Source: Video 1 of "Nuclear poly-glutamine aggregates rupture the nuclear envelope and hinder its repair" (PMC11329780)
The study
The authors express huntingtin exon 1 fragments with polyglutamine (polyQ) stretches of different lengths, with or without a nuclear localization signal (NLS), in cultured human U2OS cells and in rat neurons, and use live imaging and expansion microscopy to study the nuclear envelope.

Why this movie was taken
It shows one example U2OS cell stably expressing RFP-NLS and transfected with expanded, nuclear-targeted polyQ74-NLS, imaged about 1 day after transfection. Left panel: RFP-NLS (magenta) and polyQ74-NLS aggregates (green). Right panel: RFP-NLS alone in inverted grayscale (darker means more signal). RFP-NLS is imported into the nucleus; its distribution between nucleus and cytoplasm is used to judge nuclear envelope integrity. Epifluorescence, one frame every 2 min, 44 frames; the printed clock runs from 00:00 to 01:26 (h:min). Arrowheads and added words are the authors' annotations. Scale bar 10 µm.

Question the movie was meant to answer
In a cell with nuclear polyQ aggregates, do the nuclear outline and the distribution of RFP-NLS change over time, and if so when, where and for how long?

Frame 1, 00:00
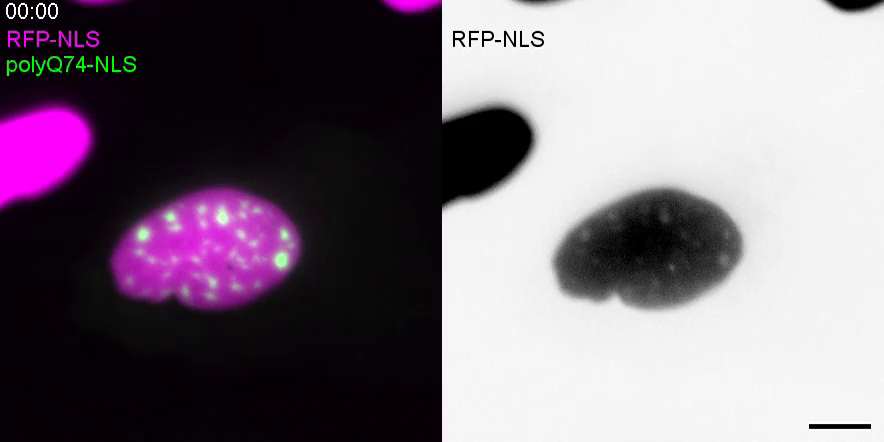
The nuclear envelope of this U2OS cell is acting as a working barrier: RFP-NLS fills the nucleus and is almost absent from the cytoplasm. That contrast is normally sustained by importins, which carry NLS cargo through the nuclear pores faster than it leaks back, while two membranes supported by the lamin meshwork keep the compartments separate. A breach would let the soluble reporter spill into the cytoplasm within minutes; resealing, by ESCRT-III and BAF in other systems, would let import refill the nucleus.

The experiment asks whether nuclear polyQ disturbs this barrier. PolyQ74-NLS has already condensed into dozens of small foci and a few larger ones, several near the nuclear rim. The larger foci appear as pale spots in the RFP-NLS panel, so the aggregates probably exclude the soluble reporter. The deeper central signal likely reflects a thicker nucleus, since epifluorescence sums through depth.

The nucleus is a smooth oval except for a notch in its lower margin, which could be a fold or a locally weak lamina; one frame cannot tell. No bleb or cytoplasmic RFP-NLS plume is evident. Neighbouring nuclei without visible aggregates show more RFP-NLS, but they saturate the display, so by how much is unknown. The filmed cell may simply express less, or may have leaked earlier.

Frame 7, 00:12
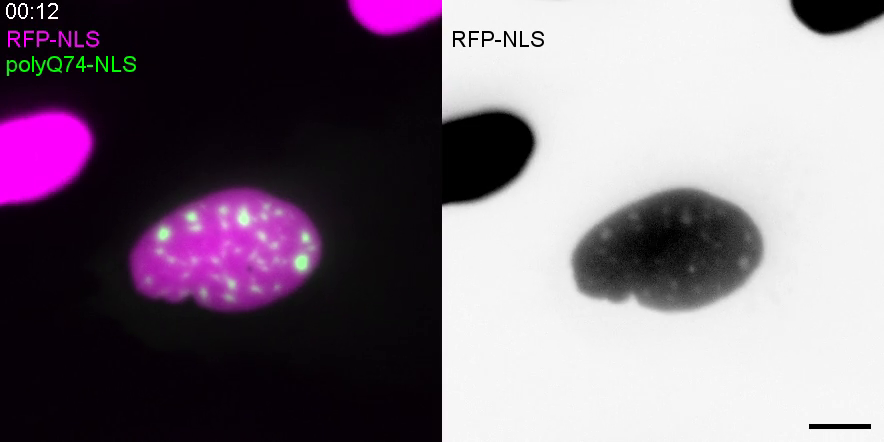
The nuclear envelope holds through these 12 minutes: RFP-NLS stays concentrated in the nucleus, with no cytoplasmic rise and no local plume. At this sampling, a large rupture should have shown as a drop in the nucleus and a gain outside, so import and containment are still in balance.

The nucleus itself travels about 3 µm steadily, while the neighbour to its left barely moves and another neighbour advances the opposite way. This rules out simple stage drift. The cell is probably crawling, or its cytoskeleton is repositioning the nucleus through LINC-complex attachments, and the envelope tolerates that load.

The polyQ74-NLS foci ride along in nearly the same arrangement, with no obvious fusion or growth, so they are probably held by surrounding chromatin or anchored near the envelope. The notch also travels with the nucleus and does not open into a bleb, which favours a stable fold, though it does not exclude a weak lamina there.

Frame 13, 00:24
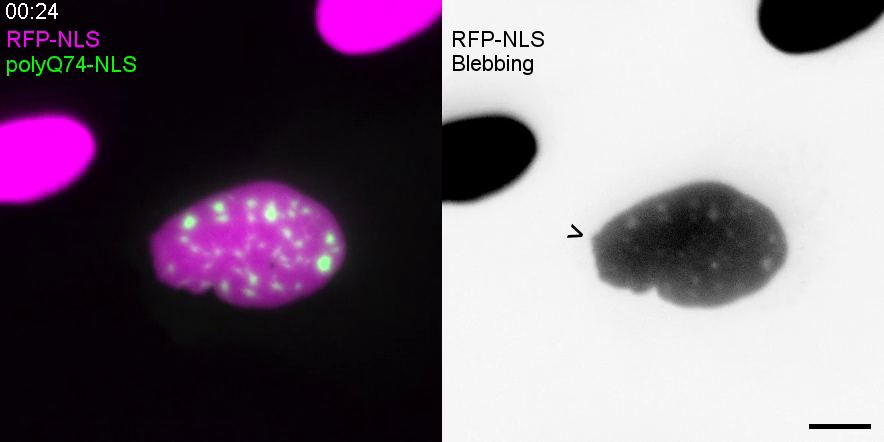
The nuclear envelope is beginning to give way locally without losing its seal. At the trailing pole of the moving nucleus, the rounded contour sharpens from about 00:16 into a small pointed corner, which the authors mark as blebbing. It grows slowly, is still tiny at 00:24, and appears away from the lower notch, so the notch is not where the envelope yields first.

The bleb is probably a spot where the lamin meshwork has thinned or parted, letting nuclear pressure push the membranes outward. A cytoskeletal pull on the pole could also make a corner. RFP-NLS remains nuclear with no cytoplasmic rise, so deformation precedes any detectable leak.

The nucleus advances another 4 µm or so and rotates slightly, slowing after about 00:20, and the polyQ74-NLS foci move with it. The nearest large focus lies several micrometres from the corner, so this view does not show a big aggregate pushing there; smaller aggregates could still weaken the lamina unseen.

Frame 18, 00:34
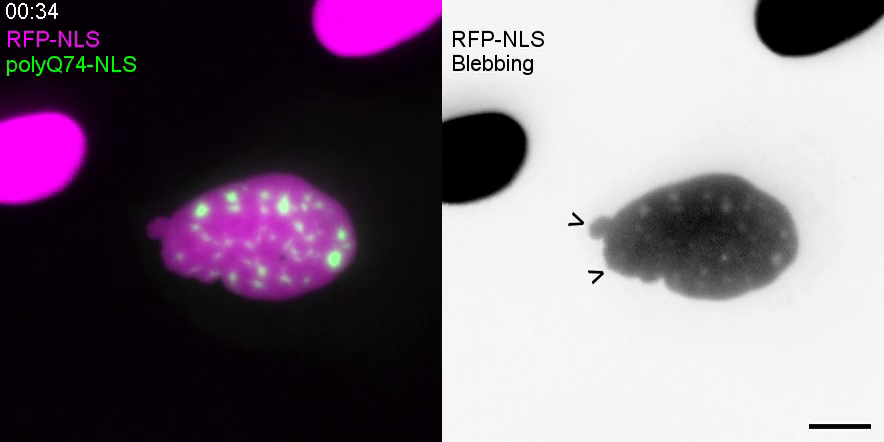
The nuclear envelope is now herniating at the trailing pole: the small corner swells steadily into a round, necked bleb about 3 µm across. RFP-NLS fills it, so soluble nucleoplasm flows in through the neck. The bleb is paler than the nuclear body, probably because it is thinner. No polyQ74-NLS focus is visible inside, and the nearest large one remains several micrometres away.

The rounded, narrow-necked shape favours membrane pushed by nuclear pressure through a gap in the lamina, as in lamin-deficient blebs in other cells, over a simple pull, which would more likely draw out a taper. Still, the bleb tip hardly advances while the nucleus moves almost 2 µm away, so a restraint there could contribute.

From 00:32 the authors mark a second site lower on the same pole, where the contour barely protrudes; weakness may extend beyond one spot. RFP-NLS shows no clear cytoplasmic rise, so the bleb membrane still holds back the reporter.

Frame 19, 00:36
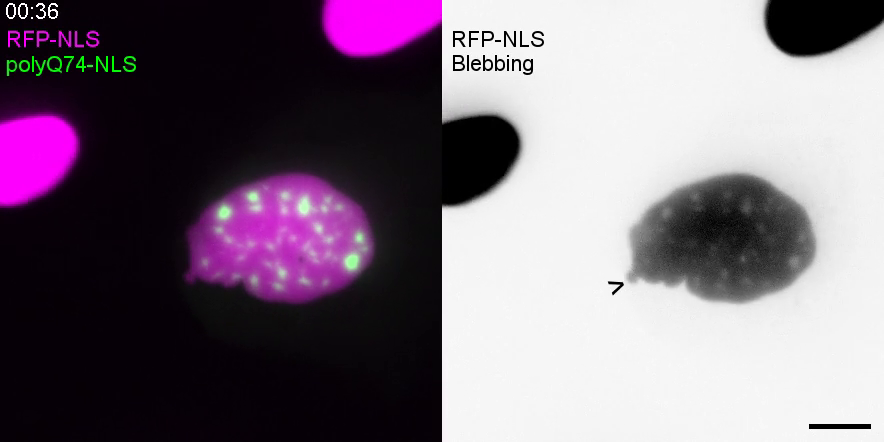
The nuclear envelope abruptly takes back its first bleb while a second one grows out. Within one 2-min interval the upper bleb collapses to a blunt shoulder, and the lower marked site pushes out a small, necked bud about 1.5 µm across. The lamina is therefore probably weak at more than one spot along this trailing margin.

The nucleus also jumps about 3 µm forward, faster than before. Its trailing pole advances more than its front, so it becomes shorter and rounder, with a flattened rear and a sharper notch. This resembles elastic recoil after a rear attachment lets go, perhaps as the cell's tail retracts. I favoured pressure over pull earlier; this recoil gives tension a larger role, and both may act.

RFP-NLS stays nuclear, with no clear cytoplasmic rise. It even becomes slightly denser as the projected nuclear area falls by about 3%, as expected if the intact nucleus thickens when it recoils. The first bleb was probably drawn back in; a brief burst that resealed remains possible, because so small a bleb's contents would hardly register.

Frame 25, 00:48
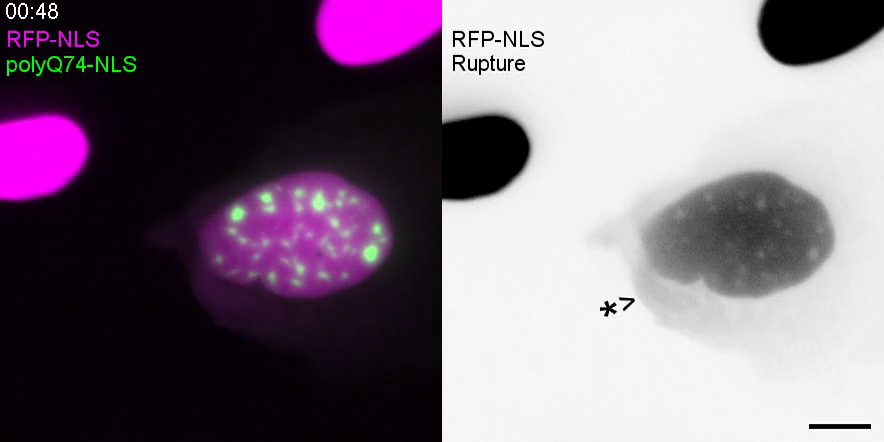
The nuclear envelope ruptures: between 00:46 and 00:48 it loses its hold on RFP-NLS, which drops across the nucleus and floods the cytoplasm. The simultaneous gain outside excludes bleaching. The second bleb barely changes until 00:40, swells to about 3.5 µm long by 00:46, then vanishes as the leak appears. Escaped RFP-NLS is densest beside that spot, more than twice as strong as ahead of the nucleus. The bleb is therefore the likely breach, though the hole itself is not resolved.

Probably its lamina-poor membrane tore under pressure or tension. The first bleb's site had stayed a pointed shoulder; it now rounds off too, and the nucleus shrinks slightly in outline while its foci draw together. Load was therefore probably released along the whole rear pole.

The nucleus still keeps more RFP-NLS than the cytoplasm, so mixing is incomplete or import still opposes the leak. The polyQ74-NLS foci stay in place and none of their signal appears outside, so these aggregates are too large or too firmly held to escape. The big foci lie far from the breach, but one small focus sits about 2 µm from the bleb's neck.

The escaped reporter reveals a narrow cytoplasmic tail behind the nucleus, supporting a crawling cell. Because this leak is so obvious, the first bleb at 00:36 more likely retracted than burst widely.

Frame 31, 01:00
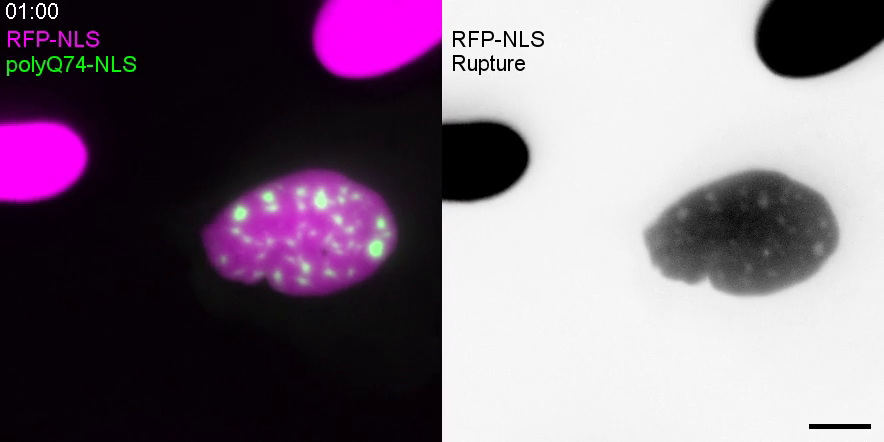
The nuclear envelope regains its barrier, and import reloads the nucleus. The leak peaks at 00:50: the nucleus is at its palest, and RFP-NLS, first densest around the rear pole, has spread toward the cell front, which supports a breach at the rear. From 00:52 the balance reverses. RFP-NLS rises in the nucleus as it drains from the cytoplasm, quickly until about 00:56 and then more slowly, reaching its pre-rupture level and leaving only a trace outside by 01:00.

Net refilling means that import now outpaces leakage, so the hole was probably closed or greatly narrowed around 00:50–00:52. ESCRT-III and BAF are plausible agents, though neither is labelled. The matched loss and gain favour re-import of escaped reporter over new synthesis, and show that the pores and Ran gradient still work. The nucleus is also smallest in outline around 00:50–00:52 and widens by about 3% as it refills. Lost and regained internal pressure could explain this, although rounding up would also shrink a projected outline.

The polyQ74-NLS foci keep their arrangement and brighten slightly, so resealing does not require their removal. By 00:58–01:00 the rear pole sharpens into a small corner again, near the first bleb's position, suggesting that the membrane was sealed but the weak or loaded lamina was not restored.

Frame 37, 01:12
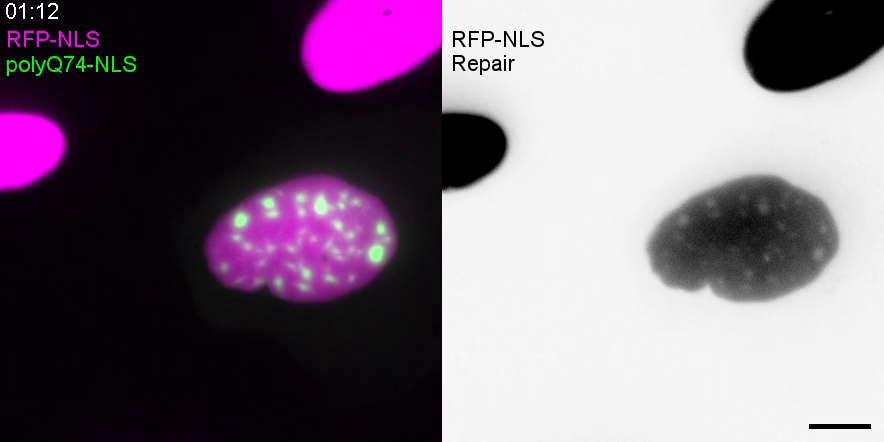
The nuclear envelope now holds its restored barrier. RFP-NLS stays concentrated in the nucleus at a nearly steady level, and the last trace in the cytoplasm fades without a second leak. Import and containment are therefore close to balance again. The authors change "Rupture" to "Repair" only at 01:10, which probably marks completed recovery; net refilling from 00:52 suggests that the hole closed or narrowed much earlier.

The small corner at the rear pole does not grow into another bleb but softens and is largely rounded by 01:12. This weakens my earlier suggestion that it showed an unrestored lamina. The nucleus has nearly stopped travelling, shifting only about 1 µm, so lower cytoskeletal load could explain the smoothing. So could lamina reinforcement: in fibroblasts, A-type lamins recruited to a rupture begin to stabilize after about 10–15 minutes [PMC8909658]. Neither load nor lamin is labelled here.

The notch persists through rupture and repair, supporting a stable fold. The polyQ74-NLS foci keep their arrangement and go on brightening slowly, including small ones that are not saturated. The barrier therefore recovers while the aggregate load remains and is probably still growing.

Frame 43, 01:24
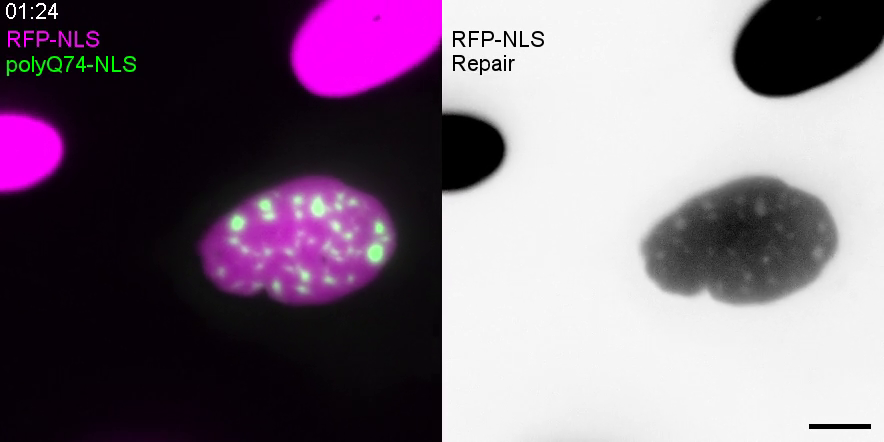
The nuclear envelope keeps its regained seal. RFP-NLS stays nuclear with no renewed cytoplasmic haze, so import and containment appear balanced more than 30 minutes after the leak peaked. The nucleus pales by only a few per cent as its outline widens by a similar amount, so its total reporter is steady. The faint signal appearing at the field's lower edge is separate from this nucleus and probably comes from another cell.

The rear pole, however, is being reshaped: it creeps back almost 1 µm while the front hardly moves, and by 01:22–01:24 it sharpens again into a small corner, without a necked bleb. The rear polyQ74-NLS foci shift with it slightly more than the front ones, suggesting that the nuclear interior stretches a little along with the envelope. A renewed cytoskeletal pull is probable, though a locally soft lamina could yield in the same way. The smoothing I noted at 01:12 was therefore temporary, and it cannot be taken as evidence of lasting lamina reinforcement.

The foci otherwise keep their arrangement and continue to brighten, and the largest ones spread, so polyQ74-NLS is probably still accumulating. The notch persists.

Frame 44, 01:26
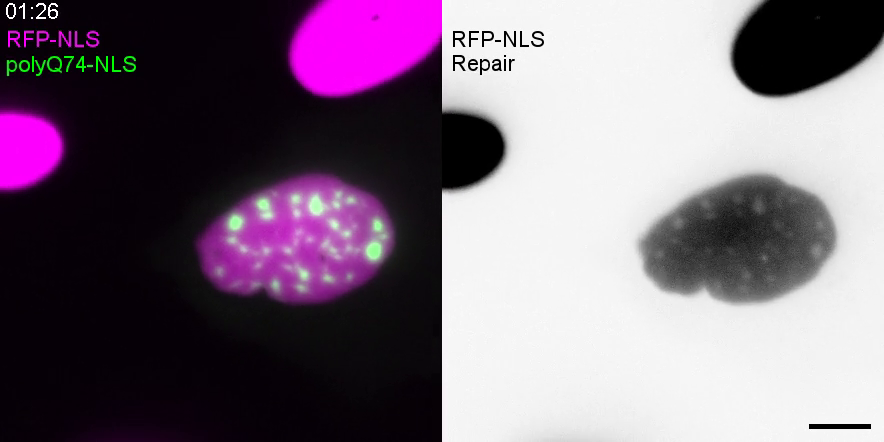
The nuclear envelope still holds RFP-NLS as the movie ends: the nuclear level is nearly steady and no cytoplasmic haze returns. The rear corner sharpens a little more, its tip moving back about 0.4 µm, but the whole nucleus and its foci shift back by roughly 0.25 µm in the same step. Only a small part is therefore new shape change, continuing the slow reshaping of the last few frames. The corner has no neck, so renewed tension on the rear pole or a locally soft lamina remains possible, and a new bleb cannot be claimed.

Over the whole record, the envelope yields repeatedly at one pole, leaks once between 00:46 and 00:48, and begins net refilling by 00:52, with most recovery complete by about 01:00. Sealing therefore seems quick and reloading slower, while local deformability persists. The polyQ74-NLS foci keep their arrangement throughout and brighten by roughly 30%, before, during and after the leak, so recovery does not require their clearance or a halt in their growth. This single cell links aggregates with rupture but cannot show that they caused it; that needs cells without aggregates for comparison.

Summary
The nuclear envelope keeps RFP-NLS inside while importins return whatever leaks out, so the reporter's distribution shows the balance between leakage and import. That balance holds until about 00:46. A trailing-pole corner appears by 00:16–00:24 and becomes a bleb about 3 µm across by 00:34. The bleb collapses at 00:36 as the nucleus lurches forward, and a second bleb forms lower on the same pole. Between 00:46 and 00:48 the second bleb vanishes and RFP-NLS floods the cytoplasm, densest beside that spot, so the envelope has ruptured, probably there. Loss peaks at 00:50, when the nucleus also shrinks slightly in outline. From 00:52 it refills and widens as the cytoplasm clears, mostly by 01:00, so the hole was probably closed or greatly narrowed early in recovery. BAF and ESCRT-III do this in other cells [PMC8909658] but are unlabelled here. RFP-NLS then stays nuclear to 01:26, although the rear pole sharpens again. The polyQ74-NLS foci keep their arrangement and slowly brighten throughout.

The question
Yes, both change. The movie answers clearly whether and when, and partly where and for how long. The outline deforms at the trailing pole from about 00:16, with blebs at 00:24–00:46, and a corner recurs at 00:58–01:00 and 01:22–01:26. RFP-NLS leaks between 00:46 and 00:48, peaks outside at 00:50, and is mostly back by 01:00, so visible mislocalization lasts about 12–14 minutes; the authors mark "Repair" from 01:10. The hole is never resolved, so its site is inferred from the second bleb and the dense signal beside it. Closure time is also inferred, because refilling needs both sealing and import. One cell cannot show that polyQ caused the rupture. Repair is not guaranteed either: another polyQ74-NLS cell in the same study blebs at one pole, ruptures and stays leaky for over two hours.

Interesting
1. The envelope fails only at the trailing pole, and the first bleb collapses as the nucleus lurches forward. Migration forces may select where a weakened envelope yields. Curvature is a rival explanation: lamin B thins at strongly curved poles, and such ruptures depend only partly on myosin [PMC8928808]. Moderately sure that the site is not random. Image lamins and actin, then inhibit myosin II or disrupt LINC complexes in cells with and without aggregates.

2. The large foci do not border the blebs, and all foci hold their places through rupture, but one small focus lies about 2 µm from the neck of the bleb that probably burst. Large aggregates may therefore not puncture the envelope directly, while small or unseen ones could weaken the lamina. In another cell of the study, lamin A piles up at an aggregate-rich pole as RFP-NLS escapes, so that pole is probably the breach. Low to moderate confidence, since epifluorescence hides depth. Three-dimensional imaging or expansion microscopy of bleb sites, with lamin and polyQ labelled, would test this.

3. The polyQ74-NLS foci brighten steadily, by about 30% over the movie even in unsaturated foci, while RFP-NLS does not. The rise starts before the rupture and continues after it. PolyQ74-NLS is therefore probably still being made, imported and recruited, and the leak does not visibly stop it. Moderately sure of the rise, less sure that it is aggregate growth, because focus or display scaling could contribute. Calibrated z-stacks and FRAP, comparing ruptured with intact nuclei, would distinguish these.

